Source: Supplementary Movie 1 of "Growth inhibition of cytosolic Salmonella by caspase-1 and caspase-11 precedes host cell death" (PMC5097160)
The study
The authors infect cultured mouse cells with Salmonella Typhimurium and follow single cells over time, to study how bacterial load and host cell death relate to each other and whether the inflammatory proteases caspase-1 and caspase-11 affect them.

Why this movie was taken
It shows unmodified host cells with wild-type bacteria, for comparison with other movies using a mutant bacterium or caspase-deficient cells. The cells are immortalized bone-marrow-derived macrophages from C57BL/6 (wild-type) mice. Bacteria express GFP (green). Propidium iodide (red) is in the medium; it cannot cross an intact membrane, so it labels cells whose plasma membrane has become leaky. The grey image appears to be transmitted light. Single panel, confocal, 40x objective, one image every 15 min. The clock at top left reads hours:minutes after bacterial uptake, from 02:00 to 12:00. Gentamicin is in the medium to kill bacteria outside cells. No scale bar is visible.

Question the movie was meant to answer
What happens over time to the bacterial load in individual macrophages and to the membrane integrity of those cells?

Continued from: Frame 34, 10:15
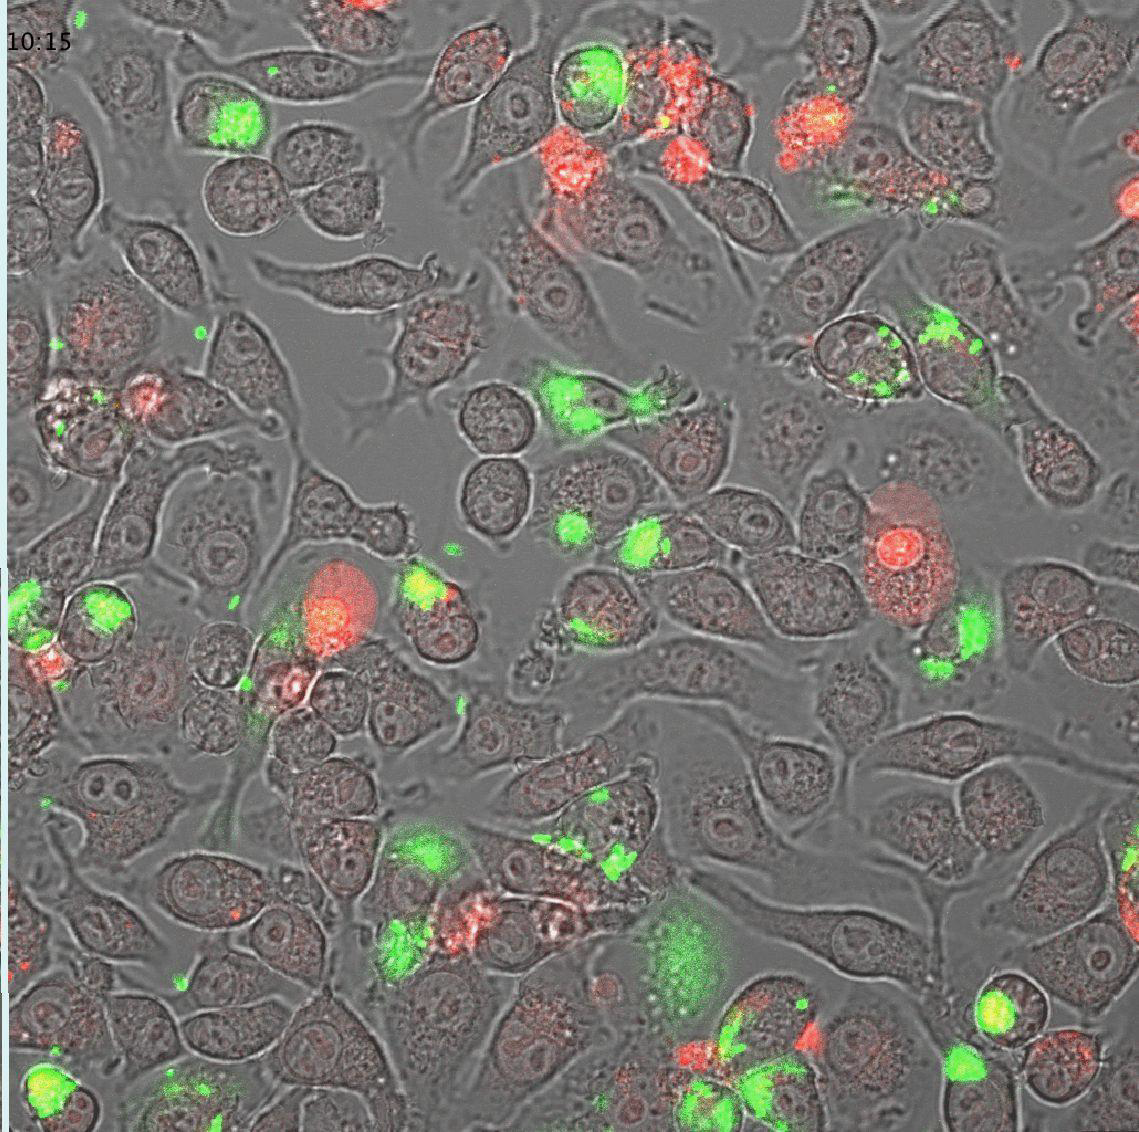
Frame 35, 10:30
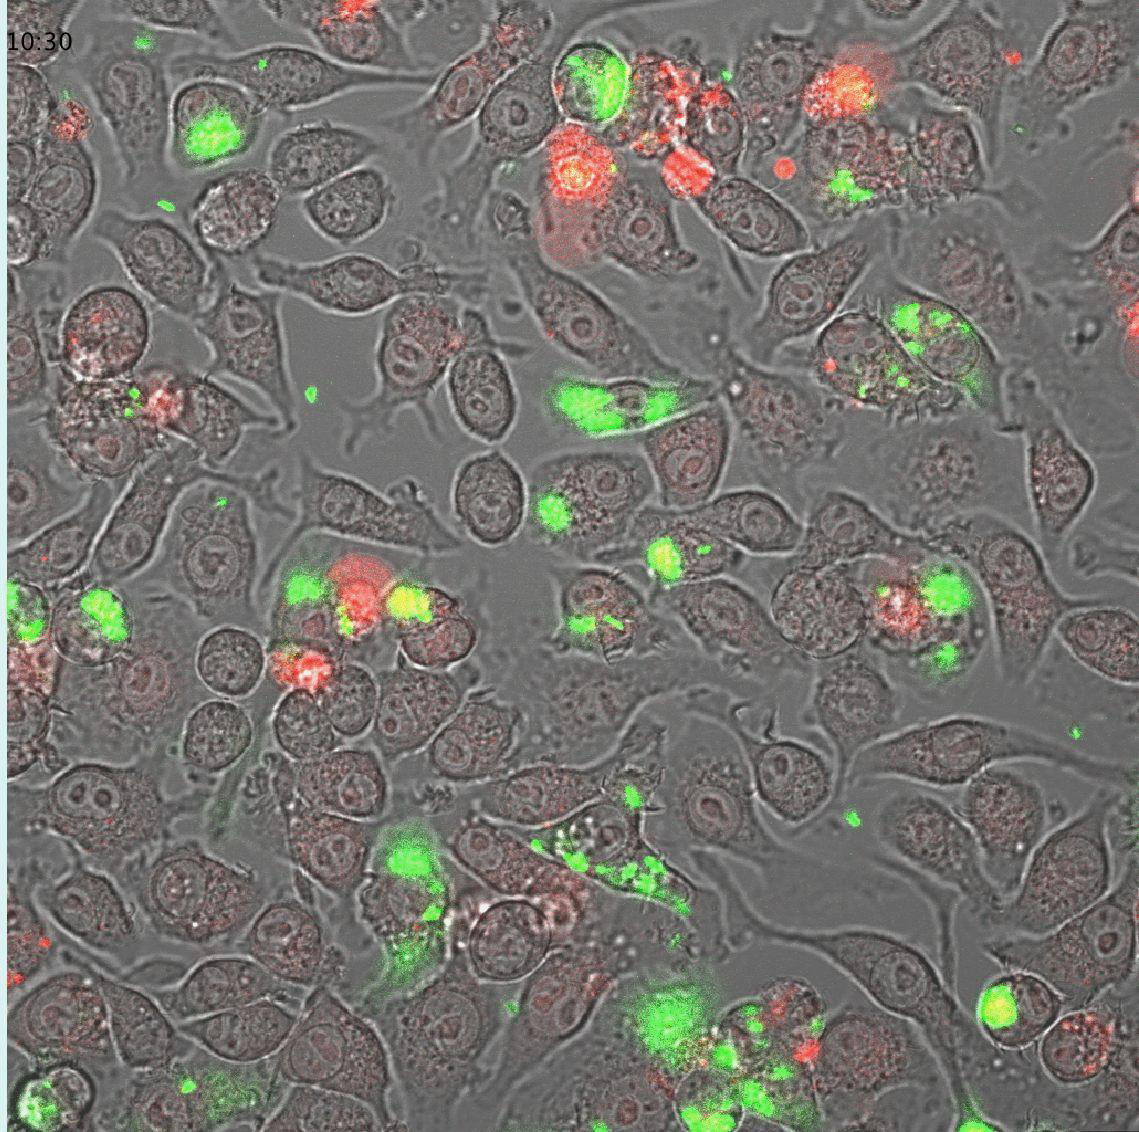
The macrophage that lysed by 10:15 has already shrunk: its dilute balloon is almost gone and a compact, granular propidium-positive remnant is left. A membrane that is open to ions and water can't hold its swelling once the balloon ruptures or deflates, although some of the body may have left focus. A small GFP spot now overlies the remnant, either a bacterium unseen before or one from the neighbour or the medium. The GFP-rich neighbour lies against this remnant, and its outline seems to curve around it. The infected macrophage may therefore be starting to engulf the corpse, though contact alone would look the same.

Heavily loaded hosts still exclude dye, and I see no clear new lysis. The infected cell in the lower group stretches from rounded to angular, spreading its bacteria along one edge. The central spindle-shaped host carries GFP on both sides of a dark nucleus. Respreading brings more bacteria into focus, so this brief gain need not be growth. At the lower left edge, a densely loaded host turns round and strongly refractile without labelling.

Cells without visible bacteria keep cycling: the paired central daughters move apart with nuclei visible, and several others round up, possibly for mitosis.

The giant upper balloon is still present, and another upper corpse again shows a dilute one.

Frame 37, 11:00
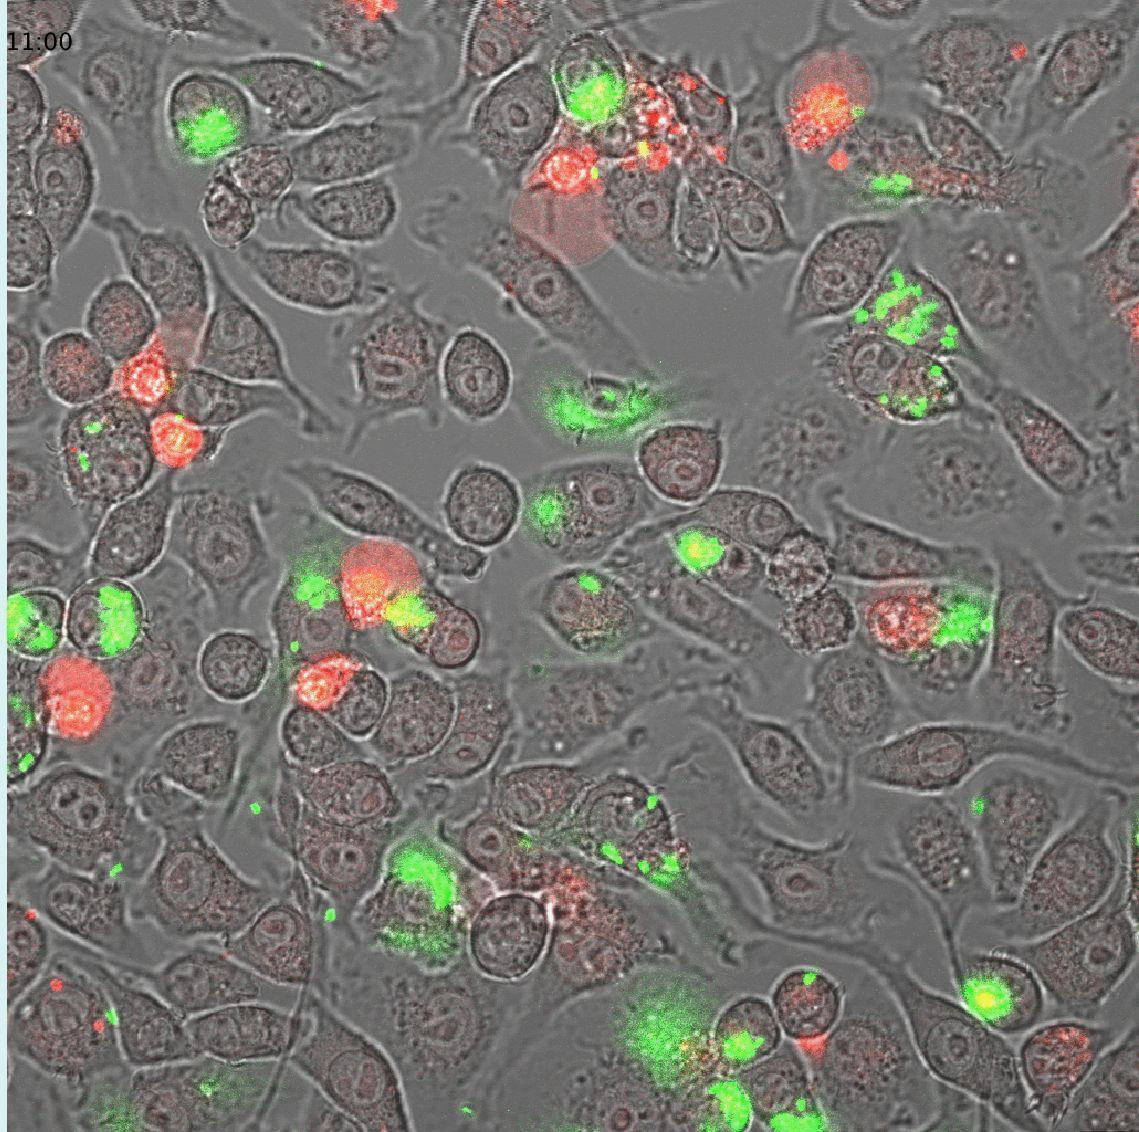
Macrophages without visible bacteria keep dividing while most heavily loaded hosts stay closed. The granular rounded cell near the top left, still single at 10:45, has split by 11:00. So has the one beside the corpse at the right, whose two blebbing halves look like cells finishing cytokinesis. A rounded cell in the left cluster probably divided too. These new hosts dilute the infected fraction.

In that cluster, a compact propidium-bright body with a small GFP spot is bright again at 10:45; it resembles the corpse seen beside the same vacuolated cell at 09:30, GFP spot included. A second, with a dilute balloon, reappears below the two GFP-rich cells by 11:00, where one stood at 09:15. Returning corpses explain both better than fresh lysis. The GFP-rich cells still exclude dye.

The densely loaded, refractile host at the lower left edge is gone by 10:45, leaving a few rods and no labelled body. It probably detached, so a loaded host can leave the field without visible membrane failure.

The right-hand corpse stays bright while its neighbour's bacteria regroup beside it. One outline still curves over both, so whether it is being engulfed remains open.

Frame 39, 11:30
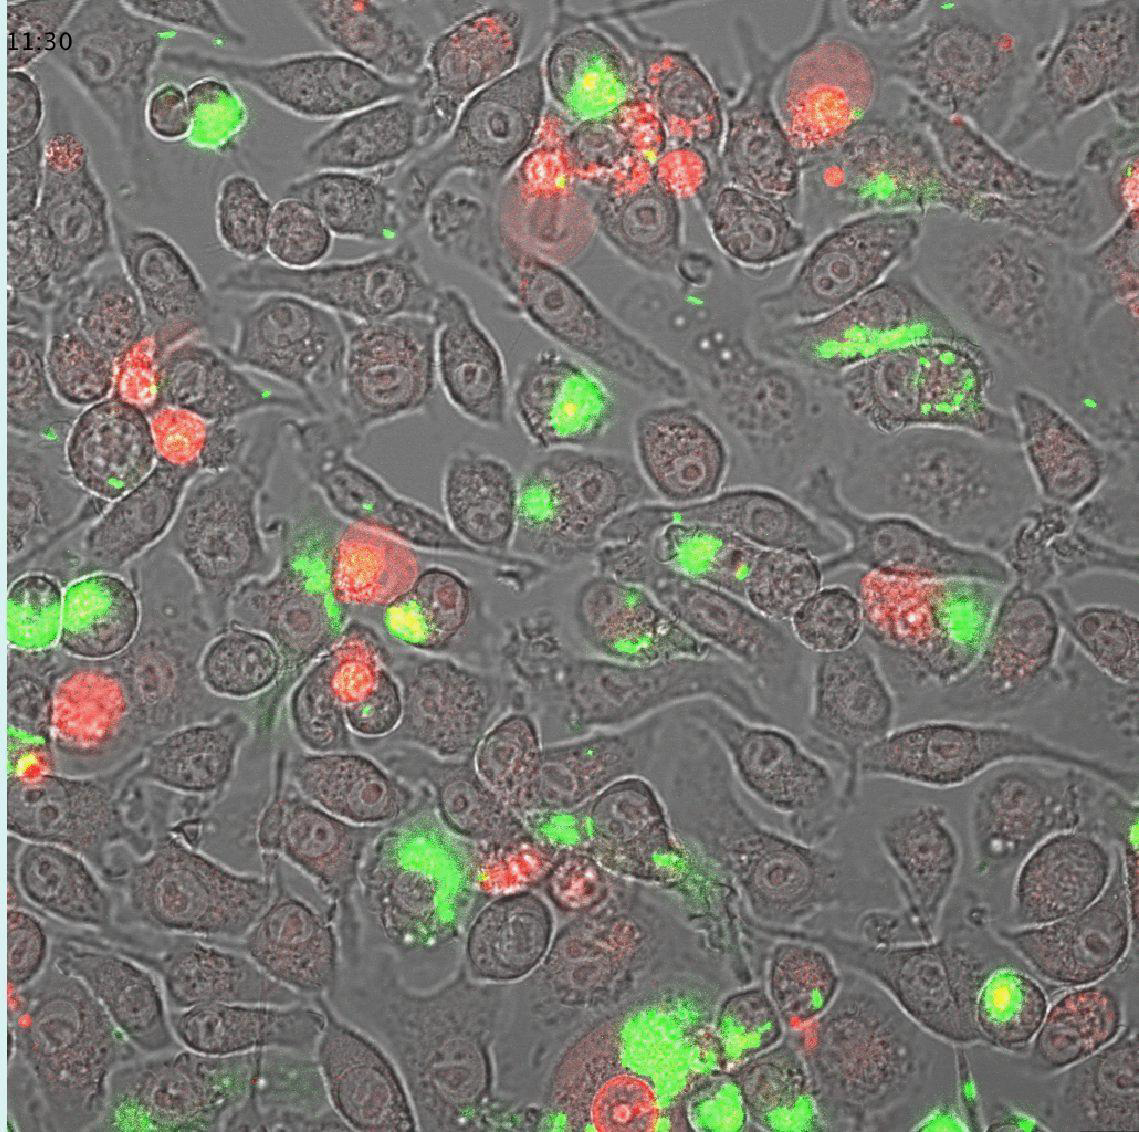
A heavily infected macrophage has probably now lysed, breaking the run of loaded hosts that stayed closed. In the bottom group, a flat cell's dark nucleus had been visible for hours beside large GFP masses and was still unlabelled at 11:15. By 11:30 the nucleus at that place is propidium-bright with its outline preserved, set in a wide area of dilute labelled cytoplasm. An intact nucleus and dye entry within 15 minutes fit pyroptosis, without identifying the caspase. The bacteria sharpen at the same moment, as if the host flattened, although some could belong to an overlapping neighbour. At the left edge, a small propidium- and GFP-positive body also appears by 11:15; the field cuts off its origin.

More isolated rods now lie between cells. Some preceded the bottom rupture, so it cannot be their only source.

The infected top-left macrophage constricts by 11:15 into a bacteria-filled lobe and a smaller one without GFP, and keeps that shape at 11:30. Unequal division is possible, but the infected cell beside the ballooned corpse constricts similarly, then rounds again by 11:30. The central spindle-shaped host draws in to a compact, ruffled cell, its bacteria packed to one side.

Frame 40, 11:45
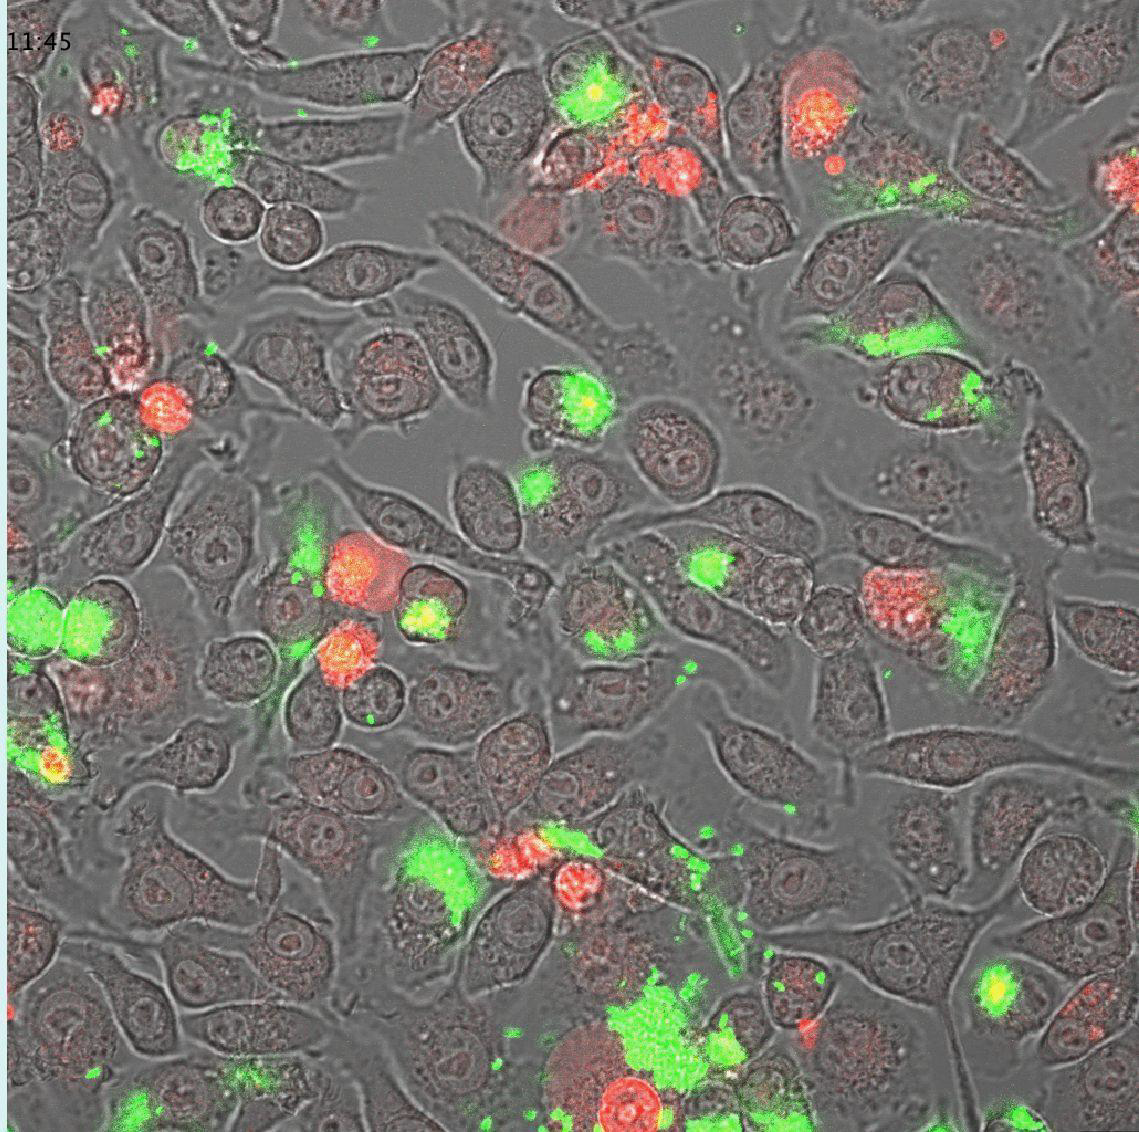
The lysed host in the bottom group is now probably releasing its Salmonella. Its nucleus labels more strongly within dilute cytoplasm, while the GFP mass loosens into distinct rods and isolated rods lie around and above it. Rods along a nearby elongated infected host may still be inside that cell. Gentamicin should curb growth outside cells, but rods taken up quickly could seed new hosts. The vacuolated cell at the left now shows several GFP spots instead of one; uptake, replication or focus could explain this.

The top-left macrophage is probably starting to break down. Its two bright-edged lobes are gone; a smooth round body remains, with bacteria spread in a ragged patch beyond any clear cell outline and small debris around. Its nucleus is not clearly labelled, so respreading is possible but less likely. A small propidium-bright body with GFP spots has appeared near it against a flat cell; its origin was not seen.

The central infected host is round and shows a few blebs but excludes dye, as do most other loaded hosts. At the left, a bright corpse fades to a faint patch beside a living macrophage; displacement remains as plausible as engulfment.

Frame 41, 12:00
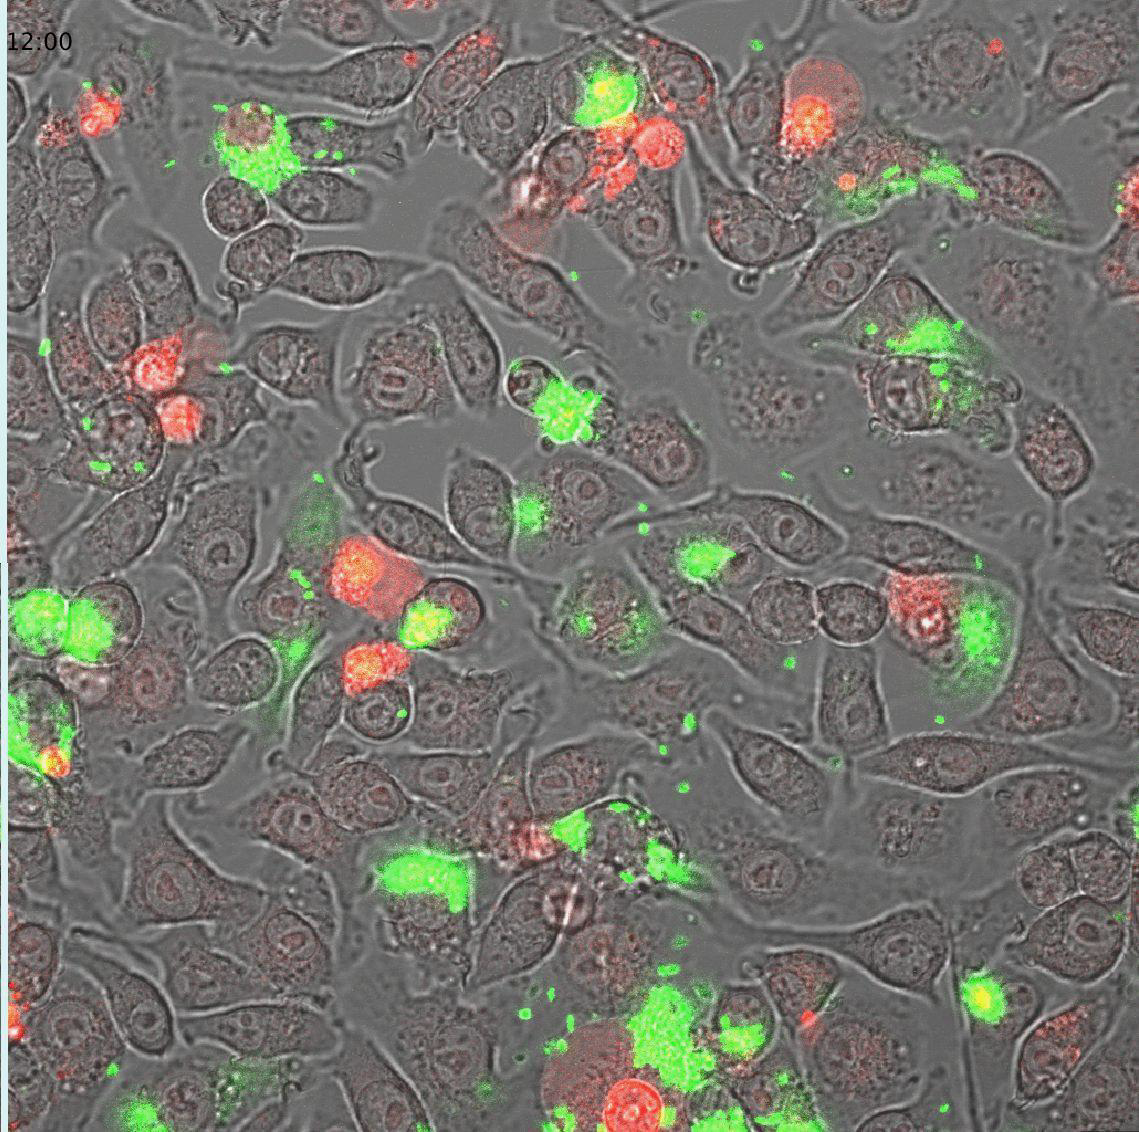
The heavily infected top-left macrophage is now breaking down. At 11:45 its GFP patch was ragged and no nucleus was clearly bright; by 12:00 a round body, probably its nucleus, carries propidium signal weaker than in the bottom host but above that of intact nuclei, amid a larger bacterial mass with separate rods nearby. Together these fit membrane failure with bacterial release. The bottom host remains clearly lysed, its nucleus bright and rods around it. The propidium-bright body that appeared near the top-left host has grown larger and brighter.

The central infected host balls up and blebs strongly around a jagged bacterial mass, yet still excludes propidium; it may be the next to die, by apoptosis or a later rupture. The elongated infected host above the bottom group has drawn back into a granular, domed cell with bacteria along its margin, so it had kept much of its load.

The granular round cell at the lower right, without visible bacteria, has split in two.

Over these ten hours, macrophages with little visible GFP often lysed early, while others held growing Salmonella loads for hours behind closed membranes; late ruptures probably freed bacteria. Load therefore did not reliably predict membrane failure, and the caspase responsible remains unidentified.

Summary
Macrophages engulf Salmonella, which can persist or replicate inside them. The host can respond by lysing, which removes the intracellular niche. At 02:00 a minority of cells hold small GFP spots, and a few are already propidium-positive. Between 02:15 and 03:30 several macrophages rupture with little visible GFP, and the propidium-labelled area more than doubles by 03:45, then levels off. These cells label within about 15 minutes and often balloon, which fits gasdermin D pores and pyroptosis but does not identify the protease. A few others bleb first while excluding dye, more like apoptosis.

From about 06:00, clearly by 07:45, bacterial load rises in a subset of surviving macrophages, most likely by intracellular replication; GFP-positive area grows about five- to ninefold between 06:00 and 12:00, depending on threshold. By 09:15 and 10:30 several carry dense bacterial masses yet exclude dye, while many cells look uninfected. Lysis continues sporadically: a probably lightly infected cell by 07:45 and one without visible bacteria by 10:15. Macrophages without visible bacteria divide repeatedly and fill the gaps. One corpse fragments over a living neighbour from 09:15, possible efferocytosis; most corpses only drift in and out of view. A densely loaded host probably detaches by 10:45. By 11:30 a heavily loaded host in the bottom group has probably lysed, and by 12:00 loose rods surround it. The top-left host is probably failing too, and a central loaded host blebs.

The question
The movie answers partly. Bacterial load diverges between macrophages: many never show visible bacteria, some keep small spots, and a subset gains dense masses (compare 02:00, 06:00, 09:15 and 10:30). Membrane failure does not track load simply. Lightly loaded cells lysed early (02:15 to 03:30) and one GFP-negative cell lysed by 10:15, whereas several heavily loaded hosts stayed closed for hours; one probably ruptured by 11:30 and another by 12:00. This argues against a single load threshold for death. Focus changes, crowding and drifting corpses prevent reliable counts and rates. One movie of wild-type cells cannot show whether caspase-1 or caspase-11 controls the outcome. In the companion movie of Casp1/11-deficient cells, propidium labelling is almost absent early and appears late in cells full of bacteria, which fits a caspase-dependent early wave; but those bacteria lack sifA, so the comparison is not clean.

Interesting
1. Division may redistribute infection. An infected macrophage divided by 04:00, leaving its visible bacteria in one daughter, while apparently uninfected cells divided often. Uneven inheritance, and slower cycling of heavily infected hosts, could shape the loads seen later. The single division is fairly certain; the wider idea is tentative. Lineage tracking with nuclear and cell-cycle reporters would test it.

2. Bacteria in corpses seem not to expand. GFP spots beside early ballooned corpses stay small while loads rise in living hosts, in the upper corpse until 11:30. Gentamicin entry or trapping in the corpse could explain this; in other work gasdermin pores average about 13 nm across, too small for large contents to leave (PMC10611922). Confidence is moderate. Test with a growth reporter, and with gentamicin omitted or washed out after lysis.

3. Rods become common between cells from about 09:45, before the 11:30 rupture. They might come from unseen lysis, release by intact hosts or flow. Their presence is fairly certain; their origin and viability are not. Photoconverting bacteria in single hosts, with three-dimensional imaging and viability reporters, could trace them and reveal reinfection.

